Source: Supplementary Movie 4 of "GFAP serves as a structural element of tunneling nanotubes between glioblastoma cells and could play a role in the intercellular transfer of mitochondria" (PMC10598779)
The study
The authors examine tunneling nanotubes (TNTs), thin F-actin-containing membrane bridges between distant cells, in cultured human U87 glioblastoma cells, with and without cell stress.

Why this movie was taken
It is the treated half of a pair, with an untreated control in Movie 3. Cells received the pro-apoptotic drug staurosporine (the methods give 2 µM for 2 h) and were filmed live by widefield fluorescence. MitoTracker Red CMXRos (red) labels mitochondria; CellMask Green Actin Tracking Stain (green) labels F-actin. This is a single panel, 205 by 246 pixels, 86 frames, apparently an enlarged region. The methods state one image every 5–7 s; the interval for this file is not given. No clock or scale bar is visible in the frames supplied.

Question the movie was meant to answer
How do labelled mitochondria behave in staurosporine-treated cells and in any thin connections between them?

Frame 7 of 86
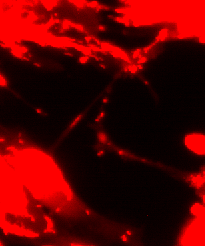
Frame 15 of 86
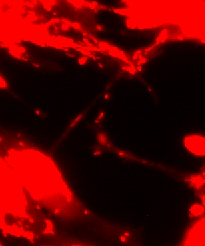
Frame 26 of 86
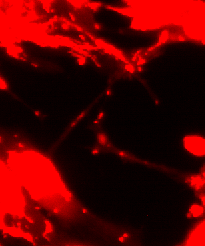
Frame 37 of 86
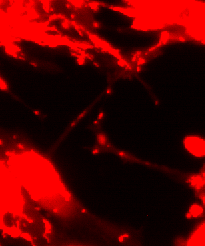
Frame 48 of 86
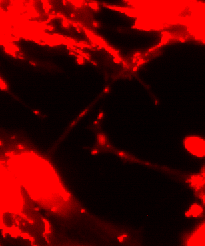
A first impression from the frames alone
Bridge and neighbouring strand meet at a punctum, kink and then straighten, as if zippering. Seen: a punctum outside the bridge's line advances toward it. By about frame 18–26 it sits on the bridge, which bends there. A fork leads on to the convergence, and by frame 48 the bridge and one arm form a nearly straight line through the punctum, while the steeper arm fades. Established: adhering thin membrane tubes and neurites can zipper, with junction position set by the balance of tension and adhesion. Inference: independent cell processes may merge laterally into a three-way connection, with the punctum wedged at the node. This could make nanotube networks without a tip finding a distant cell. The punctum could instead be cargo that slid along a pre-existing strand.

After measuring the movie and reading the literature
Bright dot climbs side strand to existing fork
In one event in drug-treated brain tumour cells, a bright, probably mitochondrial, dot climbs a faint side strand that already appears to touch a thin bridge between cells and stops at the fork, which bends and opens into a Y, without evidence that the strands lastingly zip together.

What could not be tested comes first. This is one event, in one colour, by widefield, without depth. Contact between the strands, which cell owns which arm, and the force behind the bend are untested. There is no replicate in the two independent movies, and the movie listed as the untreated control is pixel-identical to this one, although the control inset in Fig. 4D shows another field. The deposited pair therefore cannot be used to compare treated and untreated cells; an upload error is the simplest reason (inference).

The movie shows a thin bridge between two staurosporine-treated glioblastoma cells and a beaded strand from a third cell's process reaching the bridge near its upper end. The motion is real. A bright punctum climbs about 16 pixels, fast at first and then slowly, and its distance from the bridge axis falls from 10 to about 2 pixels; a camera-fixed speck stays still. The fork bends by about 54 degrees at frames 21-26 and later lies within 12-16 degrees of straight.

The first meeting is not filmed. In frame 1 a fainter swelling ahead of the punctum already touches or overlaps the bridge, and faint strand signal remains behind the punctum, above a parallel control line. The paper's two-colour inset shows F-actin along this strand.

Lasting zippering should close the gap between strand and bridge for good. It narrows by 1.4-2.7 pixels and then mostly recovers, for example 12.6, 10.0, 12.0, while the arms above the punctum open from 6.4 to 9.5 pixels. One measurement goes the other way: the extrapolated fork apex moves about 8 pixels down the strands and returns only about half way, and the recovery comes from the bridge shifting, not from the strand going back. A brief, reversible zipper is not excluded.

I judge that a MitoTracker-positive body moved along a strand already touching the bridge and stopped at the fork. The upper cell's edge stepped left by 3-4 pixels around frames 13-17, when the fork bent, so a shifting anchor is a likely cause; it cannot explain the punctum's earlier climb.

The paper prints the start and end but discusses only mitochondria in the bridge, and its fixed treated cells show Y-shaped actin nodes. U87 nanotube junctions and moving bulges are published, as are Y-bends of pulled nanotubes and tension-set axon zippers. What is left is a single filmed case of a bulge resting at a fork, of modest interest.

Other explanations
A. Lateral zippering of bridge and strand: about 15% (raised). For: apex estimate moves about 8 px down the strands by f27-38, separation narrows 1.4-2.7 px. Against: contact already present at f1; narrowing reverses; no height closes; upper arms open. A brief, partial, reversible zipper is not excluded.
B. Unzipping of two bundled tubes above the punctum: about 20%. For: one upper line becomes two arms, 6.4 to 9.5 px apart. Against: the left arm appears at the edge of the upper cell's moving sheet, so a new edge or retraction fibre is as good.
C. Y-junction or membrane bulge sliding along the bridge under tension: about 25%, can coexist with the best explanation. For: leading blob travels about 7 px in f1-17 with a nearly constant 10-11 px gap to the punctum. Against: no membrane label; the blob is lost in the upper cell's edge afterwards.
D. Overlay in projection without contact: about 15%. For: no z. Against: the bridge bends where the punctum arrives.
E. Drift, focus or compression artefact: under 3%.
Percentages overlap because C can coexist with the best explanation.

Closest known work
NEAREST: PMC10931022 (opened, passages): living U87 and LN229 cells, TNTs joined by triple and star-shaped junctions, branched ends, cargo in moving bulges ("gondolas"). Same: U87, three-way junction, moving bulge. Left as new: one bulge filmed coming to rest at a junction while the junction bends and opens, after staurosporine; the passages I read do not describe this, but I did not see that paper's movies.
PMC5478281 (opened, passages): axon zippering and unzippering set by tension and adhesion, vertices shifting sideways when pulled. Differs: neurons, many events, forces measured.
PMC9806176 (opened, passages): pulling a TNT sideways gives a sharp apex and Y-bifurcation that relaxes; cites Pontes 2008 for a glioblastoma line (not opened). Differs: bead-driven.
PMC6341166 (opened, passages): TNTs as bundles of tubes with N-cadherin threads carrying mitochondria; the authors leave open whether tubes merge along their length. Differs: neuronal cells, mostly electron microscopy.
PMC7226329 (opened): branching tumour microtubes, review. PMC7666715 (opened): little usable text.

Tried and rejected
Whole-frame registration (about 2 px, dominated by the upper cell) not used for correction. First kink-angle fit jumped from -16 to +64 deg because the brightest column switches arms; discarded for the polar scan. Two-Gaussian fits at y=98-101 are contaminated by the punctum until about f26; some upper-arm fits in f1-16 and f77-86 hit bounds and are not used. My first claim that the fork apex stays fixed was rejected by the bootstrap refit at y=104-110. Full recovery of separation was narrowed to "mostly" for the same reason. Video 3 rejected as control. No conversion to micrometres: pixel size not stated.

